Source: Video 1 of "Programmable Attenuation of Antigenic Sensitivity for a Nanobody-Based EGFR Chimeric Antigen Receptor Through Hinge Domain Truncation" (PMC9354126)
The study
The authors build CARs from camelid single-domain antibodies against human EGFR and test them in Jurkat cells, primary human T cells and mice, including versions with different hinge lengths.

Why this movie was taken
It belongs to the first tests of primary human CAR-T cells (sdAb021-BBz construct, according to the text) against target cells with differing EGFR levels. Here the targets are EGFR-high human lung cancer cells; the caption says "H929", but the text says H292, so this is probably a typing error. Target cells carry nuclear mKate2 (red); CAR-T cells co-express a green fluorescent protein (green). Both are overlaid on a transmitted-light image. Single panel, low-density co-culture in a 96-well plate (2000 target cells per well; the effector:target ratio of this clip is not stated), IncuCyte imaging every 2 h for 7 days, clock printed. Scale bar 400 µm; field 1.04 x 0.78 mm.

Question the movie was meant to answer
How do the red target cells and the green CAR-T cells each change in number, appearance and arrangement over 7 days together?

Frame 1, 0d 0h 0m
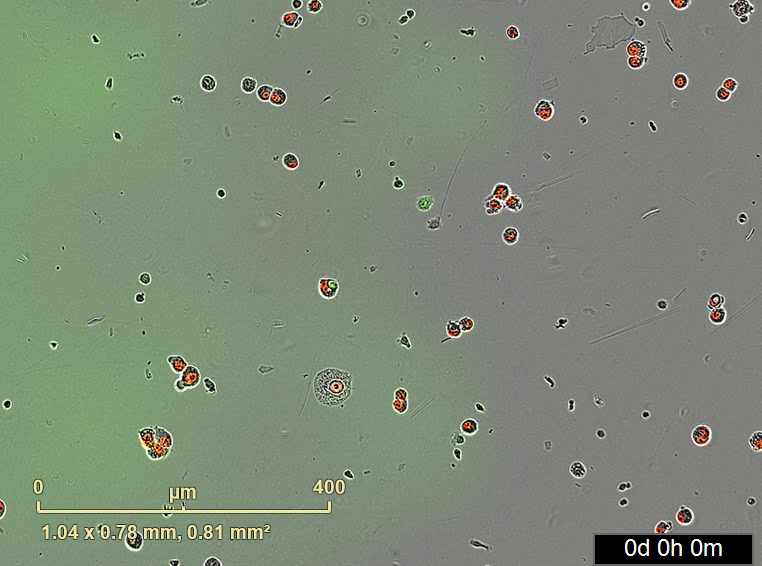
H292 lung cancer cells display EGFR on their surface, and the T cells carry a receptor whose outer end is a camelid nanobody against human EGFR. In CARs of this 4-1BB/CD3ζ type, binding clustered antigen normally triggers T-cell signalling, release of perforin, granzymes and cytokines, and, over days, T-cell division. Left alone, epithelial cancer cells would attach, flatten and grow into colonies. The movie therefore sets two expanding populations against each other, with nuclear mKate2 reporting target cells and the green fluorescent protein reporting CAR-T cells.

At the start neither side has won ground. A few dozen mKate2-positive targets sit as single cells, pairs and small clumps, nearly all still round, as expected soon after plating; one has spread into a broad, granular disc around its nucleus. Clearly fluorescent T cells are rare: one lies alone, and another small one overlaps a target, possibly an early contact, although a single frame cannot show engagement or killing. Many small, dark, unlabelled bodies are probably dim or untransduced T cells mixed with debris, so the effector number is uncertain. The diffuse green haze on one side is background, not T cells. Rounded targets here cannot yet be read as dying.

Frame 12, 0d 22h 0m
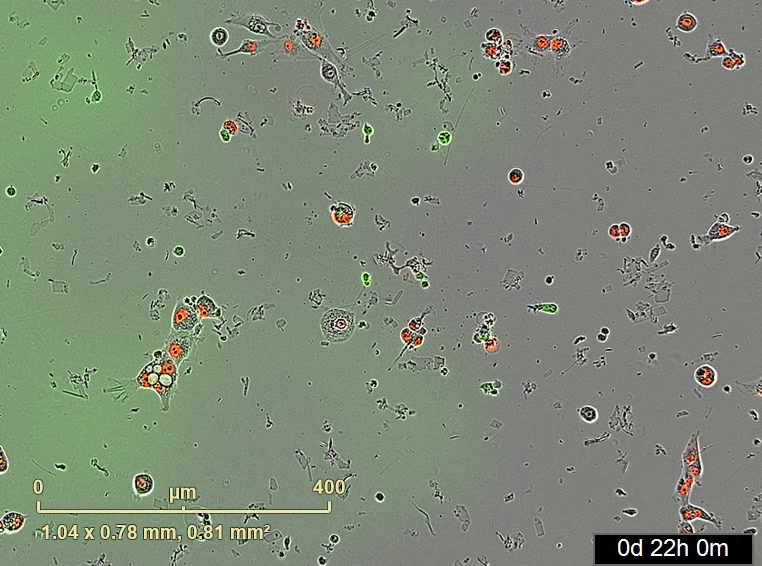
The targets establish themselves and divide while others begin to die, so mKate2-positive numbers stay roughly level, at about 30 bodies. Many H292 cells have attached, stretched out and joined into small spread groups; one group holds large clear vacuoles, a possible stress sign. One spread cell rounds up at 12 h with mKate2 filling it, and by 14 h two nuclei sit in its place and spread again. That is mitosis, in which breakdown of the nuclear envelope frees the marker. A spindly cell rounds up and is two cells by 22 h. CAR-T cells, still few, are brighter; several are elongated or ruffled, as in motile, probably activated T cells.

Also at 12 h, one clustered target balloons into a pale, smooth sphere of diffuse mKate2 that has emptied by 14 h, fitting membrane rupture. Another breaks into dim fragments beside a GFP-positive cell, and at 22 h a similar pale swelling touches T cells. Contact makes perforin/granzyme killing likely, though spontaneous death after plating remains possible.

The overlapping pair seen at the start has persisted without lysis, so contact alone is not proof of killing. The granular disc has barely changed, making my earlier reading of active spreading doubtful.

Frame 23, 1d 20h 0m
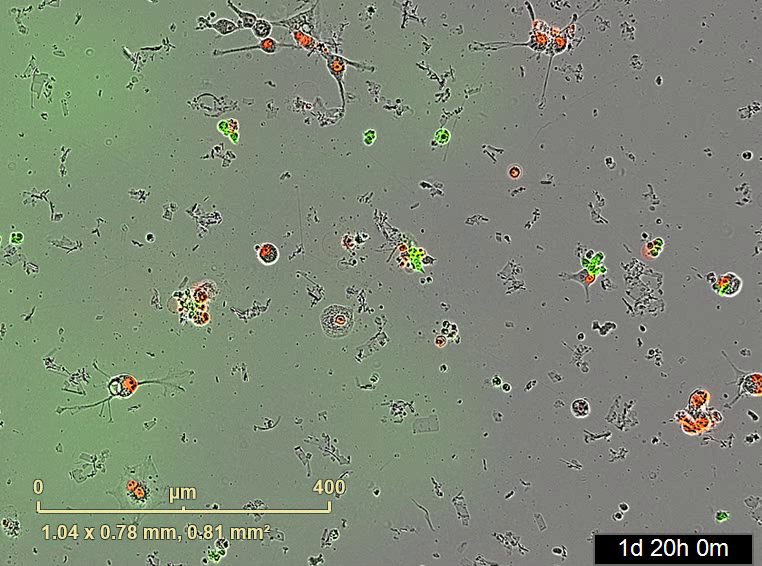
The balance is tipping toward the CAR-T cells, which now seem to be dividing and attacking targets in groups. One elongated T cell away from any target appears to give two or three cells by 26 h, about four by 36 h and a tight cluster by 40 h. Clonal growth is the likely reading, though recruitment could contribute. By 44 h that cluster sits on a spindly target, one daughter of the division near 22 h. In other systems, CAR signalling through 4-1BB and CD3ζ drives such T-cell division.

Killing speed varies. The other daughter is touched by a T cell at 32–34 h and is a pale sphere of diffuse mKate2 by 40 h, suggesting lysis, while a neighbour with an attached T cell stays mKate2-positive from 32 to 44 h. The target overlapped by a T cell since the start blebs at 28 h and lies in a diffuse mKate2 halo at 32 h, so it probably also lyses, very late. The large vacuolated group, spread at 30 h, collapses into a blebbed clump containing T cells by 40 h; one vacuolated cell survives apart. The lower-right group contracts from about 34 h, before weak GFP shows at its edge at 40–42 h, so cytokines or dim T cells are possible causes. The upper groups persist with thinner processes, although a cell on the upper-right group swells with diffuse mKate2 at 38 h.

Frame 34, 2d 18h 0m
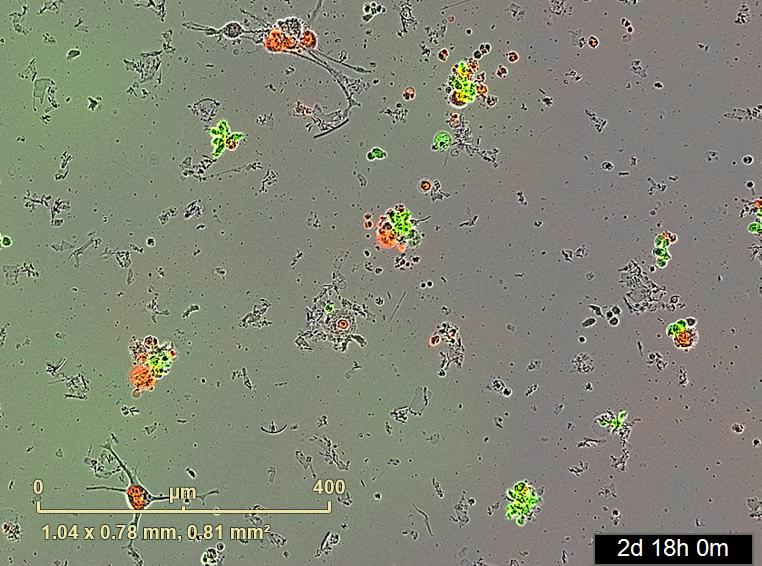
The CAR-T cells now hold the advantage: they work as multicellular clusters that kill one target group, keep growing, and take in the next. The cluster that reached the spindly target at 44 h detaches with it and travels about 240 µm in 2 h; by 50 h the target bulges into diffuse mKate2 spheres, and only a pale ghost remains at 54–56 h. A GFP-positive cluster already carrying mKate2 reaches the upper-right group from above at 46–48 h, and that group is a rounded, fragmenting clump by 50 h. The surviving vacuolated cell meets a T-cell-bearing clump at 48 h, rounds up, and swells with diffuse mKate2 by 62 h. A round target drifts against the central cluster at 52 h and is a diffuse swelling there by 66 h. Delays of roughly 2 to 14 h fit perforin/granzyme hits ending in membrane failure.

Cluster growth fits antigen-driven division, though merging may add cells. One target on the right stays mKate2-positive despite T-cell contact since 32 h, so killing remains uneven.

The flat binucleate cell and the upper-left group contract without obvious GFP-positive contact, perhaps through cytokines, dim T cells or stress. The lower-right clump, after one cell swells at 48 h, drifts to the field edge, so its disappearance is not all killing.

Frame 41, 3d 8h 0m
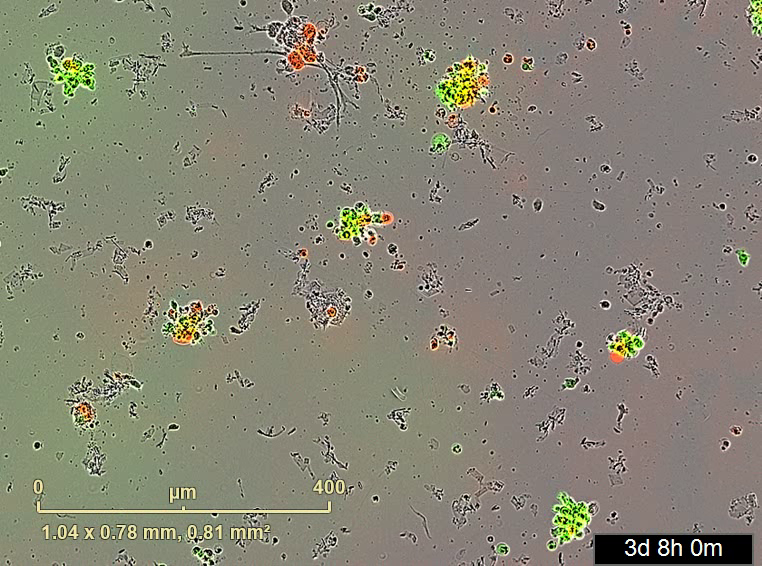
The CAR-T clusters are finishing off their trapped targets and now move as units, while few targets outside them remain intact. The central cluster reaches a lone round target after 68 h and carries a diffuse mKate2 swelling at 70 h; by 80 h it is mostly GFP-positive with small mKate2 remnants. On the right, the target contacted since 32 h, if I have followed it correctly, ends as a smooth diffuse swelling beneath an enlarged cluster. That suggests its resistance only delayed killing, perhaps until enough T cells had accumulated.

T-cell division probably continues, but fusion also enlarges clusters: two small GFP-positive groups approach larger neighbours at 70 h and are no longer separate at 72 h.

The stellate lower-left target collapses between 68 and 70 h without visible GFP contact, then at 74 h carries two smooth swellings of diffuse mKate2, which points to membrane rupture. Faint GFP lies among its remains only from about 78 h, so cytokines, dim T cells or spontaneous death remain possible triggers. The upper group rounds further but keeps compact mKate2. The granular disc outlasts its neighbouring T cell, which is gone by 76 h, again showing that proximity alone does not kill.

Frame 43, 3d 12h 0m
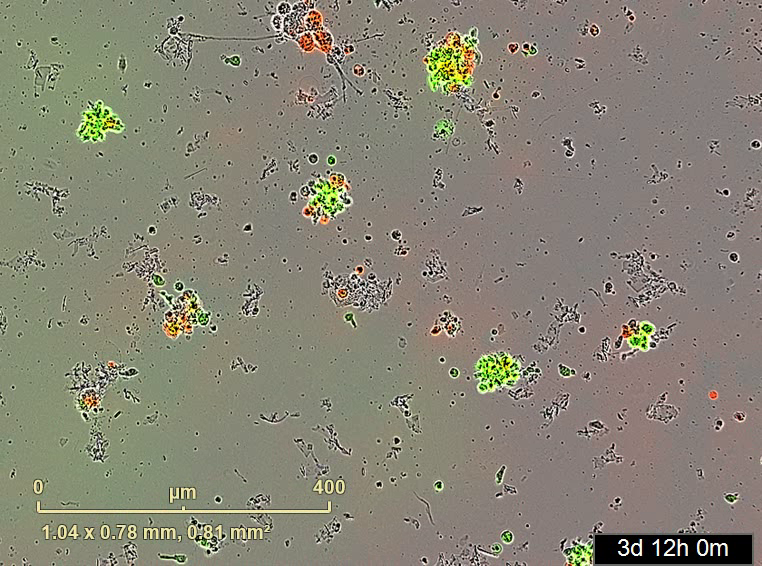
The CAR-T cells are finishing the targets already inside their clusters, and most clusters now behave as mobile or loosening masses. The diffuse mKate2 swelling beneath the right-hand cluster is gone by 82 h, leaving small fragments beside rounded GFP-positive cells at 84 h, as expected after membrane rupture. The left cluster also loses its smooth swelling, and GFP-positive cells sit at its edges and just outside.

The upper-left, central and lower-right clusters shift without merging, the last probably by over 100 µm per 2 h if I have matched it correctly. Weak attachment probably lets T-cell crawling, medium movement or both displace them. Single elongated GFP-positive cells between clusters look like searching T cells.

T cells may pay a cost too: a GFP-positive sphere below the upper-right cluster, immobile since about 20 h, has lost about a fifth of its brightness since 72 h and looks ragged. It may be slowly dying, although its outline holds. The upper target group keeps compact mKate2 without obvious GFP contact. Debris now overlies much of the granular disc, so its edge cannot be followed, but its nucleus stays compact and it may still be alive.

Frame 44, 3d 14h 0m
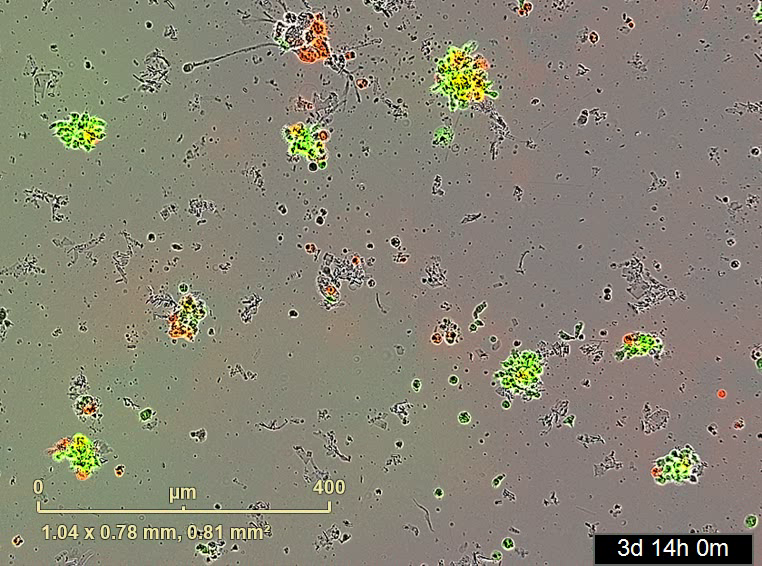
CAR-T cells are now reaching targets that had outlasted earlier rounds. The tailed T cell just below the granular disc is no longer there, and a GFP-positive crescent now lies against the mKate2 nucleus. This is probably a new contact by that cell. Debris still covers part of the disc, so its narrower outline does not show that the target has pulled in its edge, and the nucleus is still compact, so killing is not shown.

The central cluster has travelled roughly 80 µm to sit just below the upper target group, still carrying mKate2-positive bodies. The upper group keeps its mKate2, so this may be the start of an attack or chance drift.

A GFP-positive cluster with mKate2 remnants has appeared at the lower left, and a looser one at the lower right, perhaps the one previously at the bottom edge. Appearance within 2 h points to arrival, not local division. The right-hand cluster has also gained GFP-positive area around one remaining target, through recruitment, spreading or division. The dim, ragged sphere still holds its outline, so T-cell death remains unproven there.

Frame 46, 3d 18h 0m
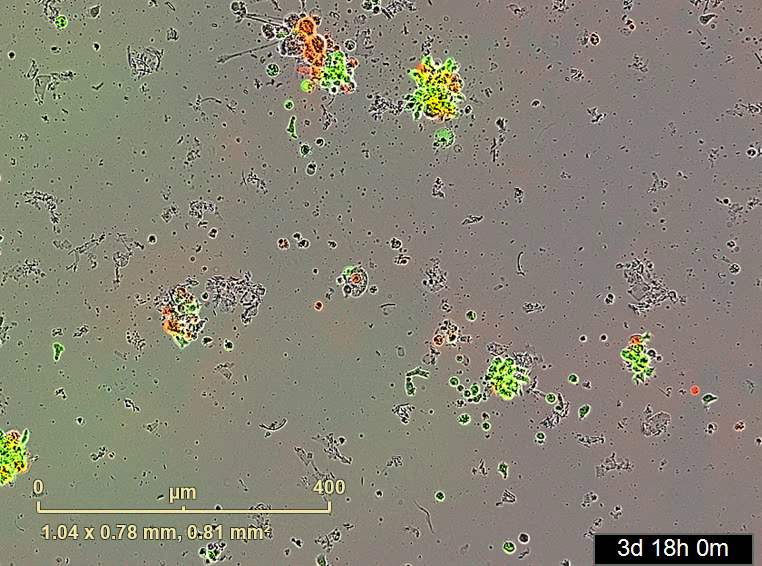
The CAR-T cells have now engaged the upper target group, the largest intact survivor. The central cluster touches its underside at 16 h and is pressed against its lower flank by 18 h. Sustained approach followed by contact favours a real attack over passing drift, perhaps with T cells gripping EGFR-bearing cells. The group's long process has shortened and its mKate2-positive cells are rounded in a chain, but they stay bright, so lysis is not shown.

The granular target comes free of its debris by 16 h, showing a round, fully spread cell with a small GFP-positive cell at its edge, then compacts by 18 h with that contact maintained and small bodies at its margin. Its nucleus remains compact.

T cells also disperse: single GFP-positive cells are more numerous around the lower cluster, and several lie behind the central one, consistent with shedding or recruitment. The upper-left cluster moves toward the top at 16 h and is out of view by 18 h, the lower-right one is also gone, and the lower-left one, which covers the stellate target's remains at 16 h, reaches the edge; movement is likelier than death.

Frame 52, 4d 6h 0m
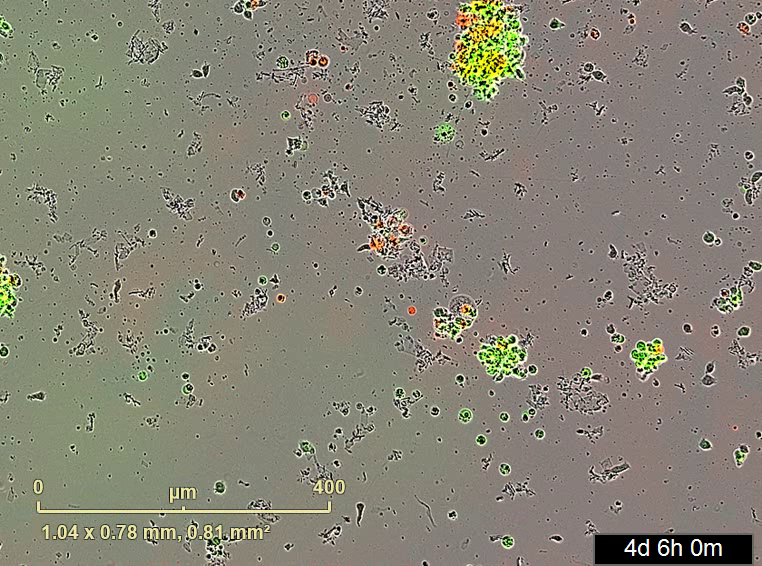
The T-cell cluster has overrun the upper target group. By 92 h GFP and mKate2 intermingle, and at 94 h a large diffuse mKate2 swelling bulges from its edge, fitting perforin/granzyme lysis. The mass drifts partly out of view, then returns beside the upper-right cluster at 100 h and fuses with it by 102 h, leaving two rounded targets and a pale mKate2 ghost. Its sudden enlargement is therefore mainly fusion, not division.

The granular target loses its round outline by 94 h with a GFP-positive cell attached and is gone by 96 h. It probably died or joined the growing clump below, where a clear sphere containing mKate2 now swells among T cells.

The left cluster loses most GFP, probably through T-cell departure or death. Its mKate2 remnants and debris then apparently jump roughly 300 µm within 2 h. Because debris travels too, passive movement deserves more weight than my earlier notes gave it. Elsewhere, clusters with little mKate2 are rounding and surrounded by single T cells.

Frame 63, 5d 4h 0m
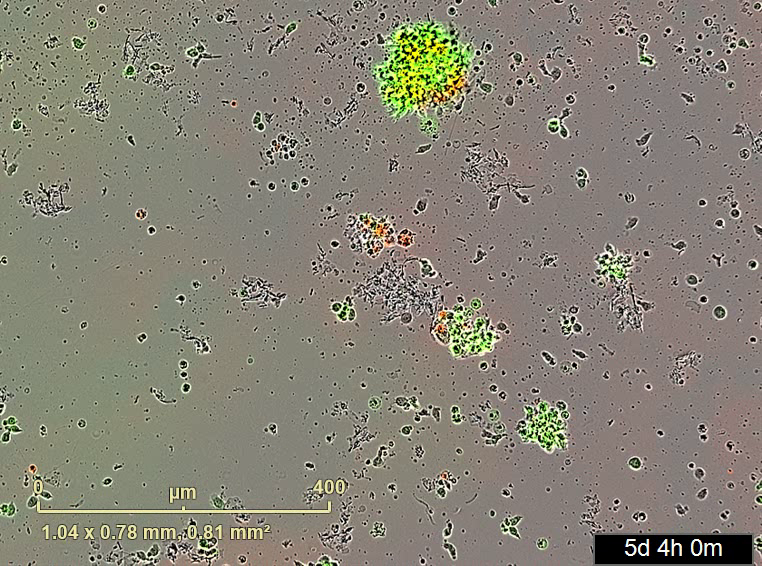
The CAR-T cells are now mostly clearing: no spread, colony-forming target remains in view, and surviving mKate2 is almost confined to T-cell clusters and debris clumps. The large fused cluster rounds up quickly, from two lobes at 106 h to a ball about 130 µm across by 110 h, as expected when adhesive T cells pack together. It then drifts partly out of view; at 124 h, if it is the same cluster, it is about 135 µm across with mKate2 concentrated at one edge. A separate GFP-rich cluster beside it at 116 h is no longer distinct by 124 h, so it may have merged or left; growth cannot be credited to division alone.

In the central clump, the clear mKate2-containing sphere is lost by 106 h, probably by rupture. Its main GFP gain comes after 120 h, as a small neighbouring T-cell group disappears, suggesting recruitment. The cluster below retains little mKate2 and has rounded T cells at its margin, perhaps loosening as antigen runs out.

A compact mKate2 body without GFP drifts steadily about 440 µm by 116 h, supporting passive transport. The ragged GFP-positive cell below the large cluster keeps dimming but still holds its outline, so if it is dying it does so slowly.

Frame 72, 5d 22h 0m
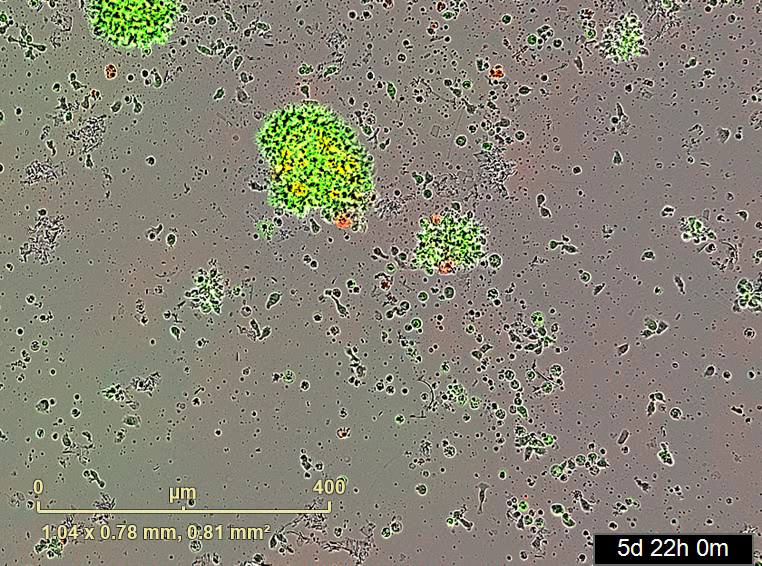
The CAR-T cells are gathering the last mKate2-positive remnants into fewer, larger clusters, and no spread target colony has regrown. Between 130 and 134 h the central clump and the cluster below it converge, and by 136 h they are one mass about 87 µm across with mKate2 at its rim. Merging therefore fits better than my earlier suggestion that the lower cluster was loosening.

The smaller, mKate2-rich clump above them gains GFP from 130 h, probably by recruiting T cells. The large cluster drifts out of view and back, lies just above that clump by 140 h, and at 142 h is slightly bigger and lobed, with mKate2 bodies at its lower edge; the small clump is no longer separate and has probably been absorbed. Such a jump within 2 h points to fusion, not division.

Rounded, weakly GFP-positive single cells are now more common, perhaps through division, shedding or drift. A GFP-rich cluster at the upper left shows mKate2 at its edge at 140 h but almost none in the part visible at 142 h. Since it is cut off by the field edge, it cannot show that T cells stay clustered without targets. Residual mKate2 need not mean live targets.

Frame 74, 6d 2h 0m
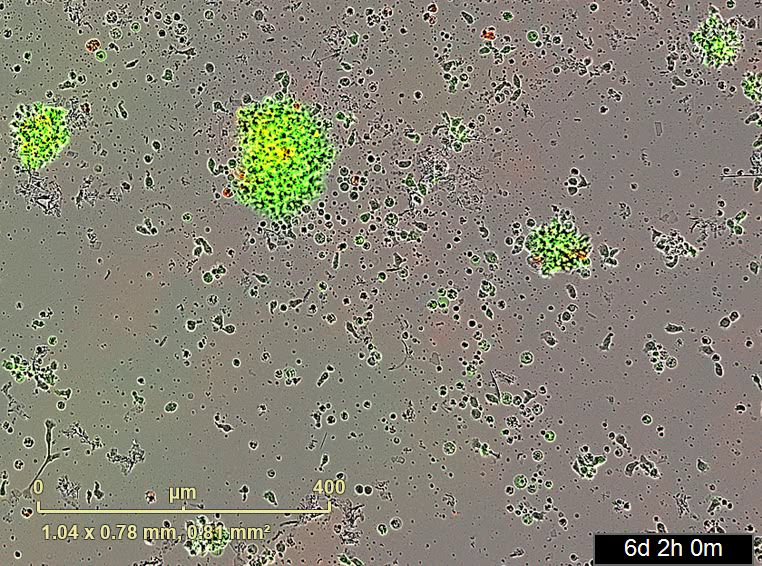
The CAR-T cells have mostly run out of intact targets, and the clusters now reshape and exchange position more than they grow. The large fused cluster loses its lobe and becomes a tall oval while its overall size hardly changes, near 155 µm across on average. The absorbed material has therefore been drawn into one mass, as adhesive T cells would do after fusion, with no visible net growth. Its mKate2 moves from the lower edge to the flank and upper interior, so the mass has probably rolled or mixed internally.

Fusion is not inevitable. The smaller mKate2-bearing cluster comes close to the large one at 144 h, but by 146 h, if it is the same cluster, it has moved over 200 µm away, so passive movement is likely. The GFP-rich upper-left cluster leaves view; the smaller one now at the left carries more mKate2 and may be a different cluster.

Many rounded, weakly GFP-positive or unlabelled cells gather below the large cluster, through shedding, drift or division. No spread mKate2-positive target has regrown; a slender, branched body at the lower left lacks mKate2 and remains unidentified.

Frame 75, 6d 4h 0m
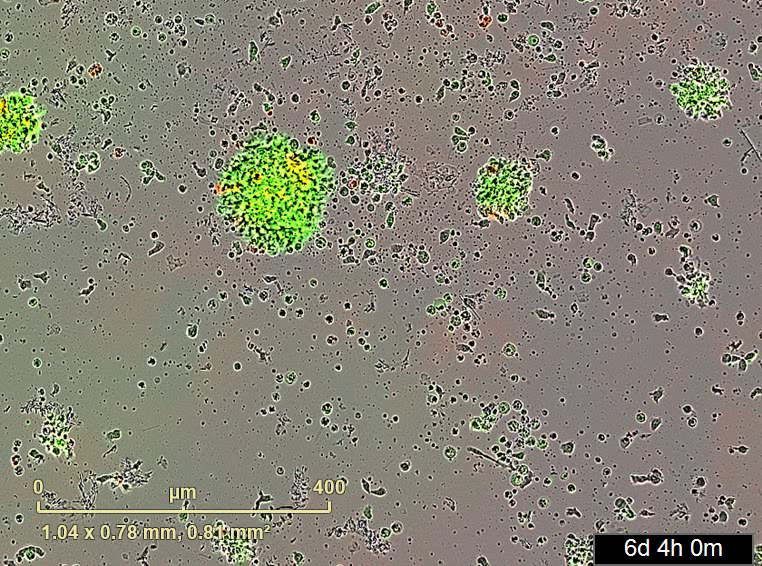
The CAR-T cells keep their clusters intact but rearrange them, with no new lysis evident and no spread mKate2-positive target regrowing. The large cluster turns from a tall oval into a near-circle about 160 µm across, with its outlined area within about 10% of the previous frame. Its brightest mKate2 patch shifts from the upper interior to the upper right. Rolling or internal cell mixing fits better than new killing or a burst of division, although it may have picked up nearby single cells.

The smaller mKate2-bearing cluster rounds up and moves roughly 110 µm toward the large one without merging, if matched correctly. The upper-right and left clusters move in other directions, so uniform flow cannot explain everything; local currents and T-cell crawling may both act. The slender lower-left body is no longer in place, arguing against a firmly anchored, regrowing target.

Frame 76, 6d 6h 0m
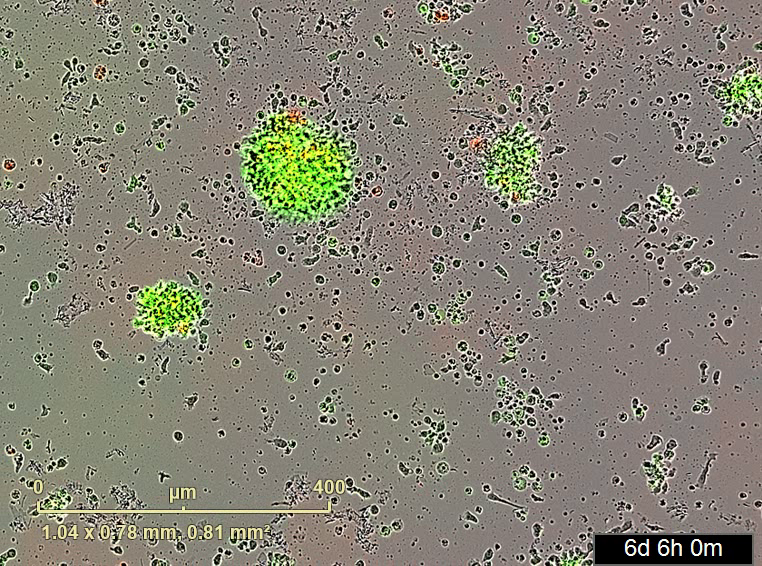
The CAR-T clusters persist as cohesive masses, but they are mostly being redistributed, with no new lysis evident and no spread mKate2-positive colony returning. The large cluster shifts about 50 µm and stays close to its previous size, so this interval gives no sign of net growth. Its mKate2 now lies at the top edge and across the upper interior, consistent with continued rolling or mixing of target remnants among T cells.

A compact cluster carrying mKate2 has appeared below and to the left of the large one, while the cluster at the left edge is gone. If they are the same, it travelled roughly 330 µm in 2 h as an intact unit, which passive transport explains better than coordinated crawling or local division.

The smaller right-hand cluster becomes elongated and ragged, with debris and an mKate2-positive body at its side, perhaps through collision or partial loosening. Rounded, weakly GFP-positive cells still form loose groups elsewhere. Without visible targets, these may be resting, dying or simply collected by drift.

